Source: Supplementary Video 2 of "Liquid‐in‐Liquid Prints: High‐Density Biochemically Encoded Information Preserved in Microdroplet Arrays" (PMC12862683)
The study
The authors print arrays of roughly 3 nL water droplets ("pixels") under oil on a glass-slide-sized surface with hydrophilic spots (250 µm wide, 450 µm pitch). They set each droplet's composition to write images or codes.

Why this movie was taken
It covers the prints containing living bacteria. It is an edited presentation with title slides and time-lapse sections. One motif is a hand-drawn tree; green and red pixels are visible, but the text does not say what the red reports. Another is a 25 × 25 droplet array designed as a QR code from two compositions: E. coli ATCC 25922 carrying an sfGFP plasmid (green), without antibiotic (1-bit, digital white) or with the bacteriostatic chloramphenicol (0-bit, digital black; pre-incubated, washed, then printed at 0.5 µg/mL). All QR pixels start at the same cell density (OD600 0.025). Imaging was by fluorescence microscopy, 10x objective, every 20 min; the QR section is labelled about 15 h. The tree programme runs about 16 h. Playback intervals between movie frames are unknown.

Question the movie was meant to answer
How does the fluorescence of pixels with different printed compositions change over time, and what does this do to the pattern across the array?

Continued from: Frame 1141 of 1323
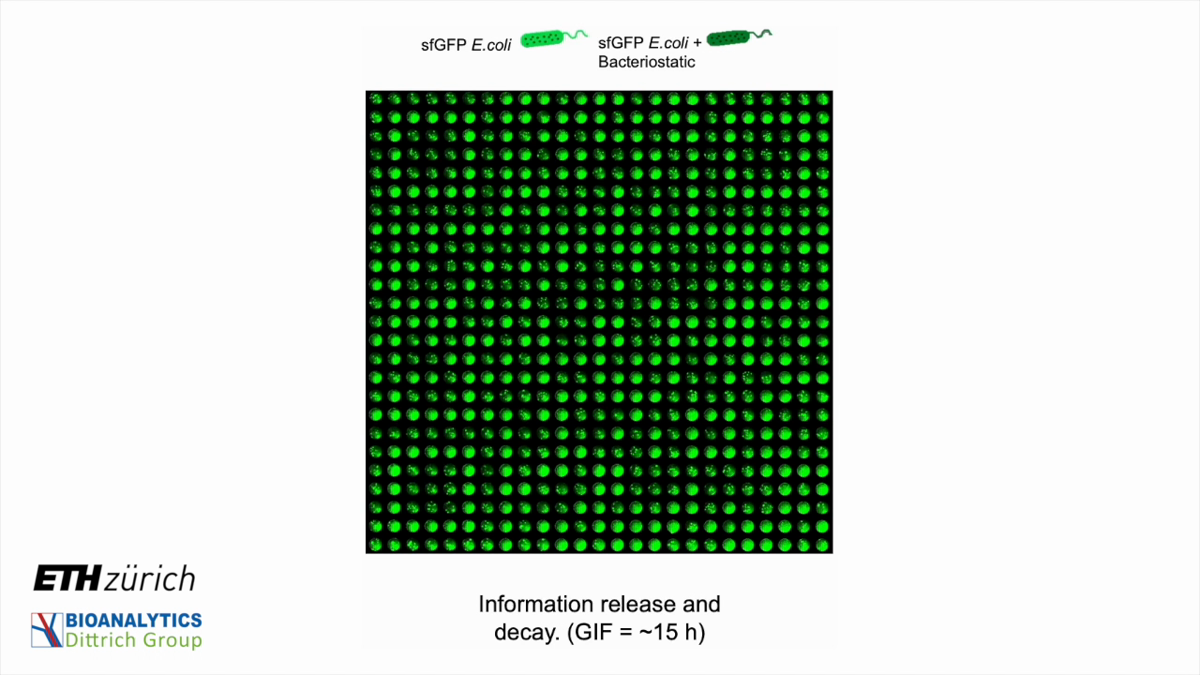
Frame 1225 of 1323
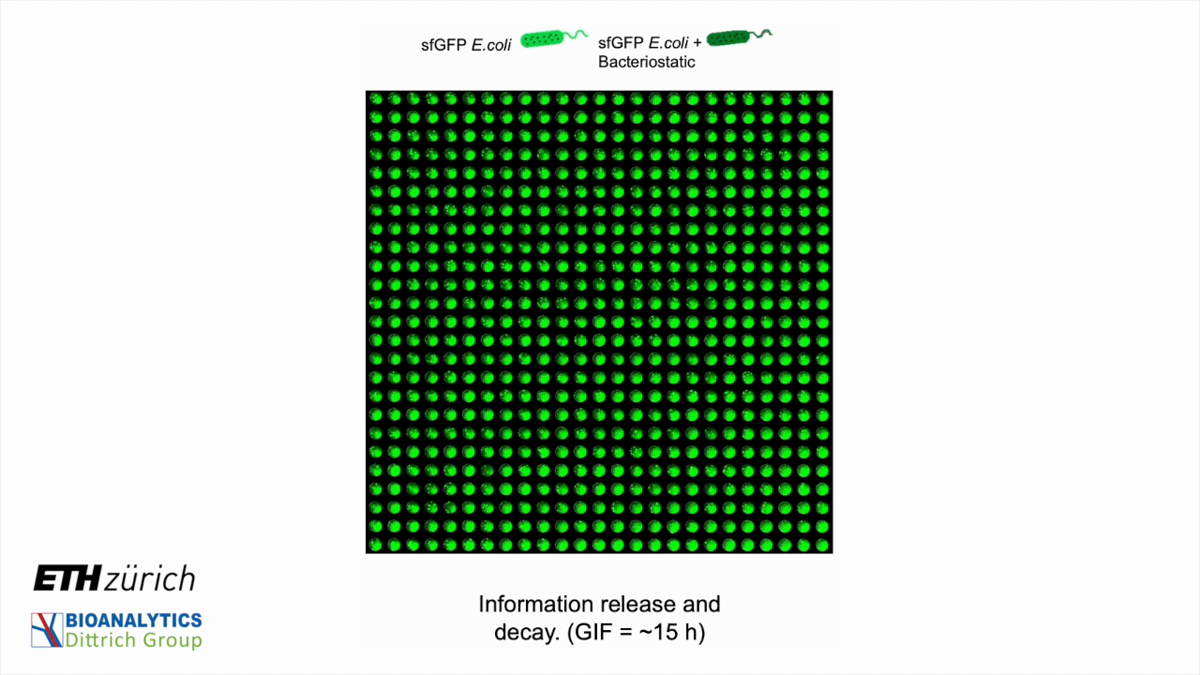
The chloramphenicol-treated E. coli have almost caught up, so the code has decayed without the untreated cultures losing sfGFP. Treated droplets rise from about two-thirds to nine-tenths of the untreated signal, mostly in the first half of the interval, and the finder squares sink into a nearly uniform array. Diffuse signal spreads between the bright specks, which stay where they were. That favours multiplying cells that fill the droplet around fixed microcolonies over my earlier alternative of clumps making reporter with little division.

The drug therefore seems to have set mainly how soon and how fast cultures became visible, rather than their final signal. The shared plateau probably reflects equal nutrient and oxygen supplies per droplet, although the brightest part of many droplets is at the top of the display range and could hide remaining differences. Partial ribosome inhibition explains the slow rise, but the drug could also have weakened over time, for example by partitioning into the oil.

The erasure is incomplete. About one treated droplet in six is still clearly dimmer than a typical untreated one, whereas almost no untreated droplet is, so a trace of the code survives. Founders in these droplets may have recovered later, or the printed dose may vary.

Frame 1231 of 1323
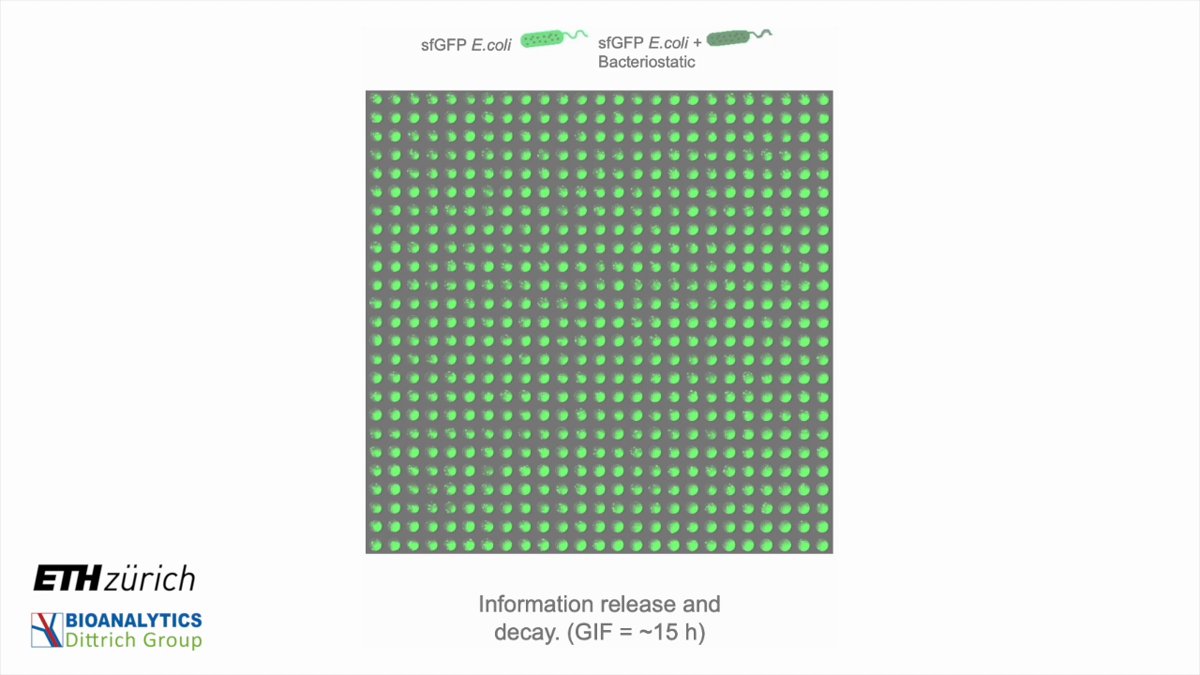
The E. coli show no measurable change here: the QR section is fading out, and the empty spaces between droplets pale along with the cultures, so this is neither sfGFP loss nor cell death. The code had decayed almost completely before the fade, through treated cultures rising rather than untreated ones dimming.

The endpoint is nearly uniform in brightness but less so in texture. Some droplets are smoothly filled while others keep separate bright specks, probably microcolonies or clumps. Set against the code written earlier, the grainy and dim droplets are mostly the chloramphenicol-treated ones, so a trace of their delayed growth survives even though single droplets overlap between conditions.

Dense signal also sits toward the same side of nearly every droplet, treated or not. Earlier, when treated droplets held only specks, they lacked this bias, so it belongs to the diffuse cell population and is not simply uneven illumination. Settling of free cells on a slight tilt is a likely cause; a response to the drug is not, because both conditions end up showing it.

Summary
Each 3 nL droplet under oil acts as a separate culture. Printed dye shows from the start, whereas a bacterial pixel appears only after its cells multiply and accumulate mature fluorescent protein. No clock is shown, so times are movie frames; each section is labelled about 15 h and steps through a limited number of held images (about 12, 15 and 22). In the single-stage tree, sfGFP *E. coli* began to rise by frame 304, had about 94% of the crown's final gain by 415 and were flat by about 450, while dye droplets stayed nearly constant. In the multi-stage tree, both reporters were silent until about 660; the sfGFP leaves then appeared, RFP fruits followed about 80 frames later, and RFP was still creeping up at 890. In the QR array, untreated cultures were barely distinguishable at 982, had written a readable code by 985 and reached a plateau by about 1100. Chloramphenicol-treated cultures rose later and more slowly, reaching 64% of the untreated signal by 1141 and about 90% by 1225. Patterns stayed in place, supporting confinement, and each culture's signal probably levelled off as nutrients or oxygen ran low. Dimming at section ends was slide fading.

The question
Composition mainly set when, and how fast, a pixel became bright. Drug-free pixels rose first, creating the QR contrast; chloramphenicol pixels followed and almost matched them, so the code decayed because its dark bits rose, not because its bright bits dimmed. Treated pixels lagged untreated ones by about 50 movie frames at low signal and about 95 at higher signal, so they were slower as well as later. If the section's 15 h were spread evenly, that would be roughly 3 to 6 h, but the image intervals are unknown. Erasure was incomplete: at the end about one treated droplet in six was still clearly dimmer than the untreated median, against almost none of the untreated. In the trees, leaves appeared from darkness or over an existing background, and RFP fruits followed sfGFP leaves. The movie answers the qualitative question clearly. It answers the quantitative question only partly: real time per image is not given, the brightest droplets reach the top of the display range, and fluorescence cannot separate cell number from reporter per cell.

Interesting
1. Chloramphenicol delayed and slowed the cultures rather than holding them. Treated signal also jumped about 1.6-fold between two consecutive images near 1105 without a matching rise in untreated droplets, so the jump is not display gain; a growth burst or omitted images could explain it. Partial ribosome inhibition or drug loss into the oil could explain the catch-up. I am confident in the catch-up, but unsure of its cause. Test several doses, measure drug in droplets and oil over time, and count viable cells.

2. Treated droplets began as a few fixed specks, far fewer than the roughly 60 founders expected, and diffuse signal later filled in around them. At the end the grainier droplets were mostly the treated ones. Cells may grow as microcolonies or clumps, or only some may recover early from the drug; in other work, chloramphenicol splits drug-resistant *E. coli* into fast- and slow-growing subpopulations (PMC10953537). The link to treatment is clear, the cellular cause is not. Track single cells at higher magnification, with a non-growing, constitutively labelled control.

3. RFP fruits lagged behind sfGFP leaves, yet rose with nearly the same time course. That points somewhat more to a later or smaller start than to slow chromophore maturation alone, which would also stretch the rise. Rim leaves also lagged slightly but ended as bright, consistent with fewer founders. The order is clear, the cause is not. Print both strains at matched densities in the same medium, swap reporters, count cells, and block translation midway to see whether RFP still rises by maturation alone.

